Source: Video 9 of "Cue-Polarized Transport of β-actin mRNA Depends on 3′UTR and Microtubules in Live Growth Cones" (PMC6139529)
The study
The authors film fluorescently labelled RNA in live axons and growth cones of Xenopus laevis retinal ganglion cells, and test how the guidance cue Netrin-1, the β-actin 3′UTR and the cytoskeleton affect its movement. They also label endogenous RNA broadly by injecting fluorescent UTP (Cy3 or Cy5) into early embryos; it is incorporated into all types of RNA, including ribosomal RNA.

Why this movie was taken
It belongs to the dual-channel imaging of endogenous RNA with live organelle markers. Cultured retinal axons are filmed live by spinning-disc confocal microscopy, with fluorescent-UTP RNA and MitoTracker, which marks mitochondria. The frames carry no colour key; green is probably RNA and magenta probably mitochondria. There is one panel, with no Netrin-1 or drug mentioned. The printed clock runs from 00:00 to 04:57, probably minutes and seconds, over 189 frames (about 1.6 s apart if evenly spaced). A scale bar is drawn, but its length is not stated for the movie. Which end of the axon leads to the growth cone is not marked.

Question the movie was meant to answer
How are the RNA signal and the mitochondria arranged along the axon, do they coincide, and how does each move over time?

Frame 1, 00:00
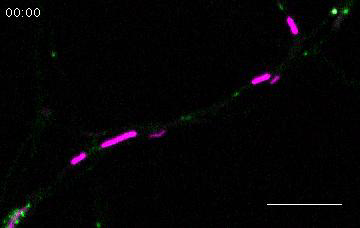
A retinal ganglion cell axon is a long, thin process that depends on microtubule motors to carry mitochondria and RNA granules far from the cell body. In other neurons, mitochondria alternate between runs and long anchored pauses, supplying ATP locally, while RNA travels in ribonucleoprotein particles that can support translation on site. Here MitoTracker marks mitochondria, and fluorescent UTP marks RNA of all kinds, probably much of it ribosomal; I assign the channels from the rod-like shapes of one signal and the dots of the other. The movie asks whether the two cargoes share positions and move together.

At the start, the axon holds its mitochondria as separate rods aligned with its length, one clearly longer than its neighbours, with bare stretches between them. RNA is sparse along this shaft, appearing as a weak haze and a few small puncta, several in the gaps between mitochondria. RNA is concentrated at the two ends instead: a thicker region at one end holds dense RNA clusters around a mitochondrion, perhaps a varicosity or a growth cone, and two bright puncta sit in the neurite at the opposite end. There another neurite, carrying its own mitochondrion, joins. So the cargoes mostly occupy different sites, although the intense mitochondrial signal could mask weak RNA on the rods. One frame cannot show which are anchored.

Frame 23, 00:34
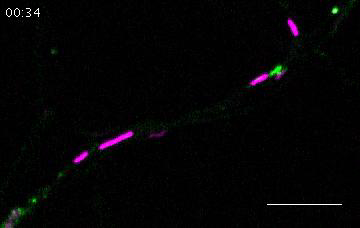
RNA moves quickly along this axon while its mitochondria stay almost in place, so the two cargoes are transported independently here. The clearest carrier is a bright, elongated RNA body that enters from the end of the axon where the neurites converge. Within about 11 s it passes the bifurcation and reaches the pair of short mitochondria, covering more than one scale-bar length. Such a rapid, directed run along the neurite is probably motor-driven on microtubules. It carries no visible MitoTracker, so it may be a cluster of RNA particles or RNA riding on another organelle; motion during exposure could add to its length.

Smaller puncta also come and go, and a string of them now lies along the shaft next to the RNA-rich region, probably exported from it, although I cannot track each one. RNA briefly shows over a mitochondrion, so masking is incomplete. The new contact could be a pause or simply a passing.

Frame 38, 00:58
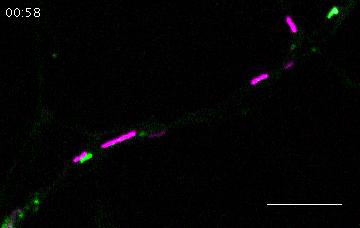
The bright RNA body keeps travelling toward the RNA-rich end, so its contact with the pair of mitochondria was a passage, not lasting capture. It overlaps one mitochondrion at 00:38, nearly stops at 00:47–00:49 just before the faint one beside the long rod, then runs past both and by 00:58 lies beside the last short rod. It covers nearly three scale-bar lengths in 24 s without a visible reversal, but in bursts rather than at an even speed. That persistence supports one motor type dominating on microtubules, probably kinesin if the RNA-rich end is distal. A weaker punctum follows the same route, reaching the gap beside the long mitochondrion.

The mitochondria mostly hold position as cargo passes, suggesting anchoring. The faint member of the upper pair is an exception: as the RNA body passes, it shifts a short way in the opposite direction, then stops. A small RNA punctum stays at its trailing end during that shift, so these two may briefly move together. No rod follows the large body, whose overlaps look like encounters on a shared, narrow path. Near the converging neurites, a second elongated RNA body enters the field by 00:57 and comes to overlap the bright punctum that has waited there throughout.

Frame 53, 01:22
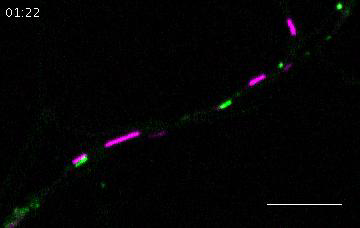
The axon sends a second bright RNA body along the same route, while the first has stalled beside the last short mitochondrion. The first body stays overlapping that rod for the whole 24 s, so its run ended in a pause, perhaps docking or local loss of motor drive; one case cannot show that the mitochondrion caused it. It remains elongated while parked, so its length is not just motion blur.

Near the converging neurites, the second body lingers over the waiting punctum for several seconds, then leaves by 01:06 and the round punctum remains in place, unchanged. The two were therefore overlapping, and the stop may have been a brief pause of the body. The body covers about one and a half scale-bar lengths in 16 s, passing the upper mitochondria. A faint MitoTracker spot at its leading tip suggests either a small shared cargo or bleed-through between channels taken in sequence. RNA also slides along the other neurite's mitochondrion from 01:16 to 01:19 and then appears at the faint rod, so both neurites probably supply this shaft.

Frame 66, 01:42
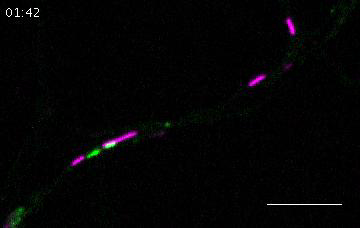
RNA transport along this axon turns out to be bidirectional, because the first body, parked at the last short mitochondrion until about 01:36, leaves backward into the gap before the long one. This weakens my earlier one-motor view: the body probably carries opposing motors, or can engage them, and its stop was a reversible pause.

The second body keeps moving the other way, covering about one and a half scale-bar lengths in 20 s. It slows near the long mitochondrion but slides along it, so overlap alone does not hold it; the two bodies now approach each other. The punctum from the faint rod lingers at the upper mitochondrion until 01:28, runs just over one scale-bar length in the next 10 s, then almost stops beside the faint mitochondrion that neighbours the long one. Its faint leading MitoTracker trace disappears as it slows, favouring bleed-through between sequential channels over shared cargo.

The waiting punctum near the converging neurites leaves the field in the opposite direction. The mitochondria barely shift, consistent with anchoring.

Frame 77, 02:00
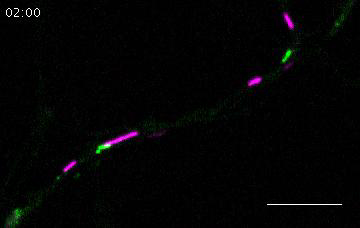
Opposite RNA cargoes now share this axon's narrow shaft without blocking each other. Between 01:42 and 01:46 the two bodies overlap at the long mitochondrion, then one stays at its lower end and the other runs backward. Either the first passed the second and kept going, or they met and the second turned back; they match in size and brightness, so the movie cannot tell. I call the runner the first body. It covers nearly two and a half scale-bar lengths in the next 14 s, slowing over the upper short mitochondrion at 01:57, then speeding on to the faint rod. Such sustained motion suggests motor transport, probably dynein if the RNA-rich end is distal.

The other body stays at the lower end of the long mitochondrion, so this is another pause beside a mitochondrion. The weak punctum, unmoved as the runner passes, then advances toward it, reaching the long rod by 01:57. The parked signal's brighter, kinked form at 02:00 may mark its arrival.

The last short mitochondrion creeps toward the RNA-rich end by over half its length, apparently without RNA, so its anchoring is looser than I implied.

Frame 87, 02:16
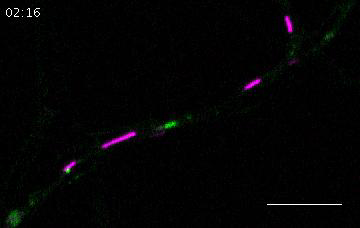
The axon now sends its second RNA body backward too, so both large cargoes can reverse and the earlier flow toward the RNA-rich end was not fixed. The first body runs on into the neurite without the visible mitochondrion and leaves the field after 02:05. The second stays at the lower end of the long mitochondrion until 02:08, then crosses the whole rod within about 3 s and nearly stops by 02:13, just past a faint mitochondrion. This stop-and-go pattern suggests switching between opposing motors, or release from a tether; the mitochondrion itself does not come along. The faint MitoTracker trace leading the body at 02:11 again fits sequential-channel bleed-through.

The kink seen at 02:00 is gone by 02:03, when a small punctum appears beside the last short mitochondrion, so the weak punctum probably passed the parked body rather than joining it. It shifts along that rod by 02:08 and then stays, perhaps docked. The last mitochondrion's creep has stopped.

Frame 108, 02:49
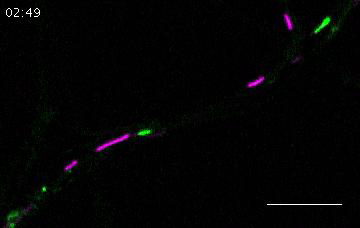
The axon now moves its second RNA body back and forth around the long mitochondrion, so the backward run was only one leg of a local shuttle. By 02:22 the body has returned to the rod's lower end, covering most of a scale-bar length in 6 s. It turns there within a few seconds and climbs back more slowly, passing the faint mitochondrion by 02:44 after a brief step the other way around 02:41, then drops beside the long rod's upper end at 02:49. Repeated reversals fit opposing motors taking turns, probably kinesin and dynein. Turning near the rod might mean a local tether, but reversal points elsewhere and the short stay argue against firm docking.

The small punctum leaves the last short mitochondrion by 02:22 and parks closer to the RNA-rich end, so it was paused there rather than docked, and RNA can also stop away from visible mitochondria. The long mitochondrion itself creeps slightly toward that end after 02:44.

A bright, elongated RNA body enters by 02:44 along the neurite the first body left through; it could be that body returning or new cargo.

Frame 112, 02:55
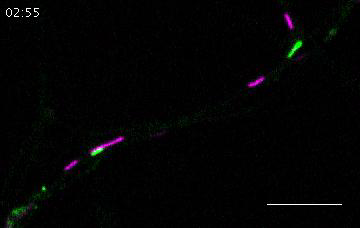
The axon's second RNA body makes another leg of its shuttle, while a third large cargo joins the shaft heading the same way. The second body runs from the upper end of the long mitochondrion to its lower end in about 6 s, fastest until 02:52 and then slowing, so it returns to the spot where it has stopped before. It slides along one flank of the rod, suggesting neighbouring tracks. The mitochondrion also shifts the same way by less than a fifth of its length, mostly before 02:52. This creep began before they touched and is several times shorter than the RNA's run, so pushing or shared transport is unlikely to explain all of it.

The newcomer covers about half a scale-bar length, nearly stalling around 02:52 before speeding up and turning into the shaft near the faint mitochondrion. Its narrow end leads, perhaps because motors pull a deformable, membrane-bound carrier; RNA does ride endosomes in other axon studies. The small parked punctum stays put.

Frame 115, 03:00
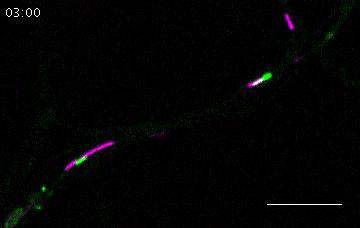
The axon's long mitochondrion is now clearly mobile: it keeps moving toward the RNA-rich end until it meets the stationary last short mitochondrion, closing the gap by 03:00. The earlier creep was therefore the start of a sustained slow run, probably motor-driven on a weakened anchor. The two rods now form one continuous MitoTracker signal, but this could be end-to-end contact or overlap below the resolution limit; fusion would need evidence of shared contents or lasting joint movement.

The second RNA body travels the same way near the rod's leading end, but the two are not rigidly coupled. It hardly moves until 02:57 while the mitochondrion advances, then outruns it and reaches the junction of the two rods.

The third RNA body covers over half a scale-bar length, narrow end first, and slides that end over the upper short mitochondrion, which stays put. That is another encounter on a shared path, with no sign yet of capture.

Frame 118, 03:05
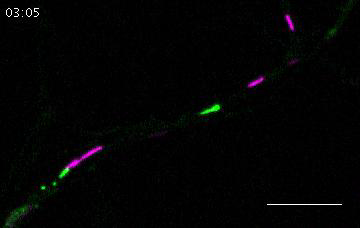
The axon now runs RNA in both directions beside its RNA-rich end: as two large bodies approach, a small punctum leaves that region and passes the parked one, which stays put. It covers over a third of a scale-bar length in 5 s, slowing after 03:02, and supports the earlier guess that this region exports RNA.

The third RNA body slides off the upper short mitochondrion and runs about 0.8 scale-bar lengths, fastest between 03:02 and 03:03. The rod is not dragged along, so this overlap was another passing encounter. The second body moves more slowly past the far end of the joined mitochondria, so it was not held at their junction.

The long mitochondrion advances until about 03:03, then stops. Its rear moves while the far end of the joined signal stays fixed, shortening the signal by about a quarter. This makes sliding alongside the last short mitochondrion more likely than the end-to-end contact I suggested, although contraction after fusion is possible.

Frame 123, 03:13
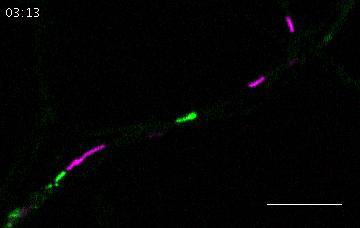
Cargo in this axon shifts from fast runs to crawling and stopping, even in stretches without a visible mitochondrion. The third RNA body covers only about 0.3 scale-bar length in 8 s, far slower than its last run. It advances until 03:08, stalls to 03:10, then resumes the same way, so slowing need not mean reversal. Its motors may be pausing, sharing load or competing; the stall lies short of the faint mitochondrion, making capture there unlikely.

The second body inches clear of the joined mitochondria by about 03:08, then nearly stops. The small exported punctum reaches its leading end by 03:06 and stays beside it, and the parked punctum shifts toward them at 03:13. These meetings could be local clustering or crowding; nothing shows that the RNAs have merged.

The long mitochondrion's rear shifts slightly backward by 03:11, making lasting contraction less likely. RNA in the rich region looks more clumped from 03:11, through rearrangement or a focus change.

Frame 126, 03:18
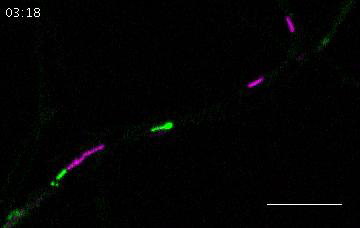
The third RNA body resumes a run toward the RNA-rich end, so the earlier crawl was a temporary slowdown, not the end of its transport. It covers about a third of a scale-bar length in 5 s, speeding up at each step, as expected if motors regain their grip or an opposing pull weakens. Its narrow end still leads a rounder rear, supporting a pulled, deformable carrier, though a string of RNA particles could look similar. By 03:18 it runs alongside the faint mitochondrion, which stays nearly still; capture cannot be judged yet.

The second body remains almost parked beside the end of the long mitochondrion. The formerly parked punctum moves up to its leading end between 03:14 and 03:16 and then stops next to the other punctum. They remain resolvable, favouring clustering at a shared stopping place over merging.

Near the converging neurites, the faint mitochondrion creeps away from the RNA-rich end, so mitochondria too can move opposite to the RNA.

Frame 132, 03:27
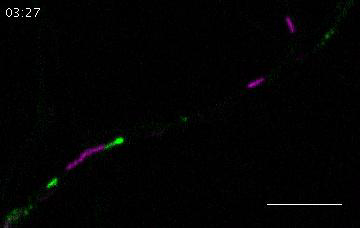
The axon sends a small RNA punctum quickly away from the RNA-rich end, past a large body coming the other way. It is probably one of the two puncta gathered ahead of the second body, because only one remains distinct there by 03:19, so that cluster was temporary. The runner shows over the long mitochondrion at 03:21 and at its upper end at 03:22, is probably hidden by the third body at 03:24, and emerges beyond it by 03:25. It covers about 1.5 scale-bar lengths in 6 s at nearly constant speed, suggesting uninterrupted motor transport.

The third body clears the faint mitochondrion without capture, then slows after 03:22 and almost stops with its narrow tip at the joined mitochondria. Its tail-like form persists while slow, arguing against motion blur. Crowding or local tethering could explain the stop.

The second body jitters beside the rods, then steps toward the RNA-rich end by 03:27, overlapping or leaving the remaining punctum. The mitochondria barely move.

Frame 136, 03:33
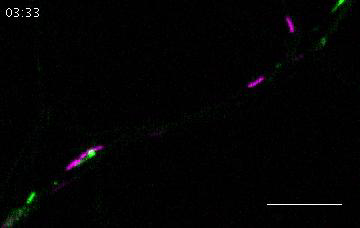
The axon's two large RNA bodies resume moving toward the RNA-rich end, so their stops were again temporary. The third body slides about 0.4 scale-bar length along one flank of the joined mitochondria, fast until 03:30, then slowing and almost stopping by 03:33 with its tail beside them. The rods stay put, so this is either another passing encounter or the start of a pause.

The second body covers about a third of a scale-bar length and stops at the edge of the RNA-rich region by 03:32, delivering its cargo there at least briefly. It leaves the remaining small punctum behind, so at 03:27 the two had overlapped, not merged.

The small runner continues the opposite way, probably reappearing beyond the upper short mitochondrion after another 1.5 scale-bar lengths, though I lose it around 03:32. Both signals dim together then recover, indicating a focus shift, not RNA loss or mitochondrial depolarization. A new bright RNA body appears in the incoming neurite, so traffic continues from that side.

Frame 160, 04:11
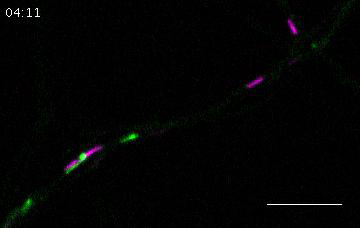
The axon brings a fourth large RNA body in from the converging neurites and runs it toward the RNA-rich end. It covers about 3.4 scale-bar lengths in 38 s, slowing to a crawl at 03:45–03:49 where the neurites meet, then travelling about twice as fast as on entry. It passes the upper short mitochondrion between 03:52 and 03:59 without slowing, and the faint one by 04:11. Neither rod follows, so mitochondrial encounters need not interrupt transport.

By contrast, the third body stays on the joined mitochondria, its round part creeping only about a tenth of a scale-bar length while its thin extension reaches their far end. This is now a prolonged pause, but tethering and motor competition both remain possible.

The joined mitochondria meanwhile lengthen by about a third until about 04:02, mostly by the rear moving back, then shorten again by 04:11. Their summed MitoTracker signal hardly changes in either well-focused phase, which supports one rod sliding along the other over loss or contraction of either.

The second body lingers at the RNA-rich region, changing shape. A second small punctum appears ahead of the joined rods at 04:05; both are lost by 04:11, perhaps through movement or focus. The faint mitochondrion near the converging neurites reverses slightly.

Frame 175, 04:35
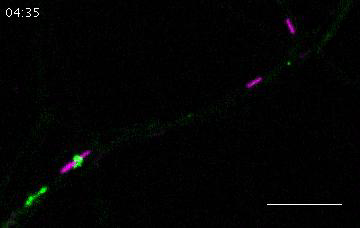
The axon's fourth RNA body keeps running toward the RNA-rich end and catches up with its predecessors. It covers about 0.4 scale-bar length in 5 s, crosses the third body and the joined mitochondria between 04:16 and 04:23, then nearly stops by 04:32 and links end to end with the waiting second body by 04:35. So the third body does not block the path; this is more likely a passing than an exchange of RNA, but the two were unresolved at 04:19. The link shows clustering near the rich region, not proven merging.

The third body still creeps, while its thin extension shortens until the body is compact by 04:35. A pull on its leading end has probably relaxed while the round part stays held.

The joined mitochondria shorten by about a fifth by 04:16, mainly from the rear, probably by renewed sliding. A small punctum seems to run the other way, nearly one scale-bar length in 3 s, consistent with fast motor transport. The faint mitochondrion near the converging neurites shifts outward again.

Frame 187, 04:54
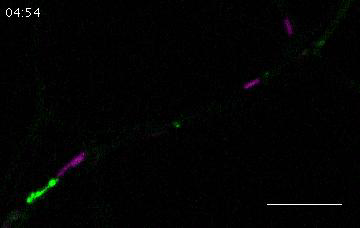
The axon releases its third RNA body from the joined mitochondria, so that long stay was a reversible pause. The body stretches toward the RNA-rich end by 04:38 and its round part follows, clearing the rods by 04:48 after about 0.4 scale-bar length. The thin leading part supports motors pulling a deformable carrier. At first the joined rods move with it: by 04:42 they shift about a third of their own length the same way, while the distant rods and the RNA waiting ahead hardly move. As the body pulls clear, the rods spring back about halfway. That fits a temporary link between RNA carrier and mitochondria that stretches and lets go, though both could also be pulled by the same motors or on the same track.

The second and fourth bodies collapse into one compact signal by 04:38, through overlap or the departure of one. The third body then links end to end with it and nearly stops, so RNA again gathers where earlier cargo waited; merging is unproven.

A small punctum pauses near the converging neurites until 04:42, then runs about 1.5 scale-bar lengths the same way. It passes the upper short mitochondrion by 04:48 and probably meets a weaker, nearly parked punctum by 04:54. Another punctum stops beside that rod. All mitochondria dim together, suggesting bleaching or focus rather than local depolarization.

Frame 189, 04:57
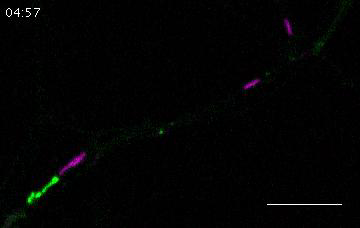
The axon keeps its RNA mobile while its mitochondria hardly move. The small runner passes the weaker punctum it had met at 04:54: the brighter one pulls ahead by nearly a fifth of a scale-bar length by 04:56, then slows, while the weaker one stays nearly parked. Their meeting was therefore a brief overlap, not a merger. The punctum beside the upper short mitochondrion remains there.

At the rich end, the linked RNA does not visibly change: its front is fixed, and its round rear stays within the small wobble it has shown since it parked. The gathered cargo is paused, and whether it is one stretched carrier or several bodies end to end cannot be decided from its shape.

Across the movie, RNA moves fast, pauses and reverses, whereas mitochondria mostly stay put or creep. Their overlaps are mainly passing encounters, with some reversible pauses and one short shared shift as the third body pulled away. Most of this RNA is therefore not carried by the visible mitochondria. Local support for translation remains possible but untested here.

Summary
The retinal axon moves RNA and mitochondria as largely independent cargoes along one narrow shaft. Large RNA bodies run, pause and reverse, as expected of cargo driven by opposing microtubule motors, while mitochondria mostly hold position, probably anchored. The first body crosses the shaft toward the RNA-rich end (00:34–00:58) and parks until about 01:36, then turns back to meet a second. After they overlap (01:42–01:46) one of these two look-alikes runs back and leaves after 02:05. The other shuttles around the long mitochondrion (02:08–02:55), then reaches the edge of the RNA-rich region by 03:32. A third joins the shaft by 02:55 and rests on the joined mitochondria (03:33–04:35). A fourth passes it, covering most of the shaft from 03:33 to 04:32. From 04:48 RNA forms a linked strand just short of the rich region. Small puncta travel both ways. The long mitochondrion is the main exception to mitochondrial stability: it creeps from about 02:47, meets its neighbour by 03:00, and the joined signal then shortens, lengthens and shortens again. Polarity is unmarked, so kinesin and dynein cannot be assigned.

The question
The movie answers this partly. The arrangement is clear: mitochondria are separate rods with bare stretches between them, and RNA lies mostly as bodies and puncta elsewhere (00:00). Overlaps are frequent but usually temporary, as at 02:00, 03:00 and 03:33; by 04:57 the large RNA has moved beyond the rods. RNA covers several scale-bar lengths, whereas mitochondria stay or creep, so most visible RNA is not carried by these mitochondria. Pauses also occur away from them, so capture is not shown. One contact does look mechanical: the joined rods shift with the third body (04:35–04:42). In other Xenopus retinal axons, RNA-bearing late endosomes often pause on mitochondria (PMC6333918), which could explain such stops, but no endosome marker is used here. The limits are one axon, inferred channel identities, sequential-channel bleed-through, bright rods that may hide weak RNA, focus changes, bleaching, and uncertain identities where cargoes cross.

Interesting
1. Large RNA bodies change shape, extending a thin end before the rounder part follows, and as one leaves, the joined mitochondria shift a third of their length with it and spring back about halfway (04:35–04:48). This could be a deformable membrane carrier, perhaps an endosome, pulled by motors while still linked to the rods. The shape change and shared shift are clear; the carrier and the link are guesses. Imaging RNA with Rab7 or LysoTracker and mitochondria, at higher resolution, would test both.

2. RNA repeatedly stops just before the RNA-rich region, ending as a linked strand (03:32, 04:35, 04:57). This could be a local tether, a microtubule gap or crowding. I am moderately sure of the shared site and unsure of its cause. Labelling microtubules, actin and ribosomes, then perturbing each, would test it.

3. The long mitochondrion joins its neighbour by 03:00. The joined signal shortens by 03:05, lengthens until about 04:02, and is by 04:16 about as long as the long rod alone was. Its summed MitoTracker signal hardly changes through the last shortening, so sliding side by side is likelier than fusion and contraction, with moderate confidence. Photoactivating matrix GFP in one rod would show whether contents mix.

